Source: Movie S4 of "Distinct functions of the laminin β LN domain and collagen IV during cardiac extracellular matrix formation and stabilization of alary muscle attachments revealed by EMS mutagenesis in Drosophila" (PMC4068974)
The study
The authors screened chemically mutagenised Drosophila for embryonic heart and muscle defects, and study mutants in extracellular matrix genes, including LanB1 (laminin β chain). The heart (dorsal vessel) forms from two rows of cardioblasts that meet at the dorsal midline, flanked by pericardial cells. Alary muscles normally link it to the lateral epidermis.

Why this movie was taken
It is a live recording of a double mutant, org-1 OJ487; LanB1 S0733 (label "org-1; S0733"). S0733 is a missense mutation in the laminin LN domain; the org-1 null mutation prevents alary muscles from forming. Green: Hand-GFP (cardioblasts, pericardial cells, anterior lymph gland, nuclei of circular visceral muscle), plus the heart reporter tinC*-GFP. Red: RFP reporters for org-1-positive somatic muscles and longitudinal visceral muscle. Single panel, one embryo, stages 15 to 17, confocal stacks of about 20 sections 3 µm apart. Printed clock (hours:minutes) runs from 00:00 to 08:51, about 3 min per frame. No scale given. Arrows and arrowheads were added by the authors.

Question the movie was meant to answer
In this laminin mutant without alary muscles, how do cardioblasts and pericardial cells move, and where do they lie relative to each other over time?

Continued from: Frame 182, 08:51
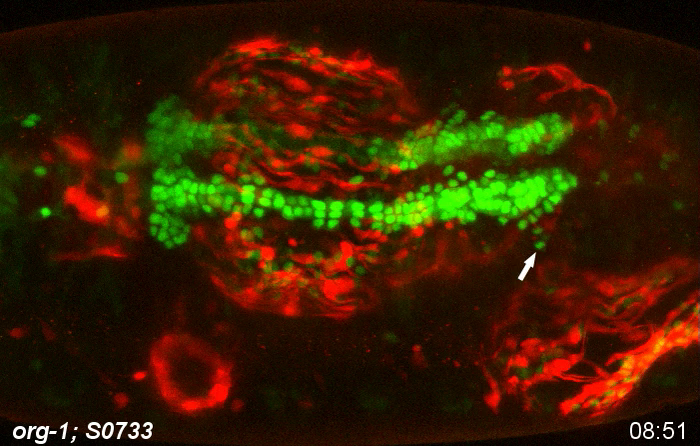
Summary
The embryonic heart forms when two cardioblast rows are carried dorsally, probably by the closing epidermis, and adhere at the midline. Pericardial cells normally keep pace through extracellular matrix. In this double mutant, the rows start widely separated (00:00), touch anteriorly by 01:09 to 01:18, zip together (02:36) and close mid-trunk by 03:42 to 03:54. Local steps and kinks largely even out, so cardioblast cohesion appears robust.

Attachment of probable pericardial cells is weaker and patchy. The first-marked cell lags from 00:24 to 00:57 but rejoins its row by about 02:54. The second, on the other side, is left behind at 01:42 to 01:54, is stranded by 04:15, and returns to the heart by 06:30 to 06:54. A third is drawn out on a thin strand at 03:57 to 04:12, steps farther outward by 04:48 and stays isolated. Further cells loosen mid-trunk from about 06:54. The heart's posterior tip also retreats headward from about 01:36 to 07:54, by roughly a sixth of the heart's length. The joined cord bends beside the reshaping midgut (05:27 to 05:48), and from 08:03 the whole embryo rocks, probably through muscle twitches, without separating the rows. Lumen formation cannot be judged.

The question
The movie answers this partly. Cardioblasts converge and remain side by side (00:00, 02:36, 06:54, 08:18). Most probable pericardial cells flank them, but individual cells lag, detach, recover or remain stranded (01:54, 02:54, 04:12, 04:48, 06:54). Because org-1 loss removes alary muscles, these separations do not require alary muscle pull and fit weakened laminin-dependent anchorage. In the study's companion recordings, the wild-type posterior tip stays in place and its pericardial cells mostly keep file, although an occasional GFP-positive cell lies off the heart there too; the LanB1 single mutant shows posterior retreat, with pericardial cells pulled away by detaching alary muscles. Alary muscle detachment in LanB1 mutants is also reported in a review (PMC10822924). Retreat in both mutants fits lost posterior anchorage. One embryo per genotype, no org-1 single mutant, and no matrix label or pericardial-specific marker leave the cause unproven. Rolling also changes apparent distances after 08:03, and the heart recorded twice at 08:51 makes the final position of the arrowed cell unreliable; the wild type shows such late movement too, so rocking itself is not a mutant effect.

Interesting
1. A stranded cell comes back. The second-marked cell moves inward at 06:30 to 06:45, hours after losing its row, so detachment may be reversible through migration, residual links or carriage by other tissue. The return is clear; its mechanism and reattachment are uncertain. Membrane and matrix labels with single-cell tracking could distinguish these.

2. One cell is drawn out and then moves outward again. The arrowed cell stays joined to the heart's edge by a thin strand until about 04:12; the strand is gone by 04:18, yet the next outward step comes only at 04:27 to 04:48. A tissue other than alary muscle may pull, or the cell may crawl. The strand and displacement are clear; tension is a guess. Faster imaging, and laser cutting of the strand in embryos with and without LanB1 function, could test it.

3. The cardioblast rows correct misalignment. The wavy row straightens by 02:36, and the posterior step becomes a shared bend by 03:12 and smooths by 05:24, before the whole cord bends again. Mutual adhesion may buffer poor matrix support. Straightening is clear, but correct cell matching is unknown. Cardioblast identity markers, and partial reduction of cadherin or Slit/Robo signalling in this background, could test it.

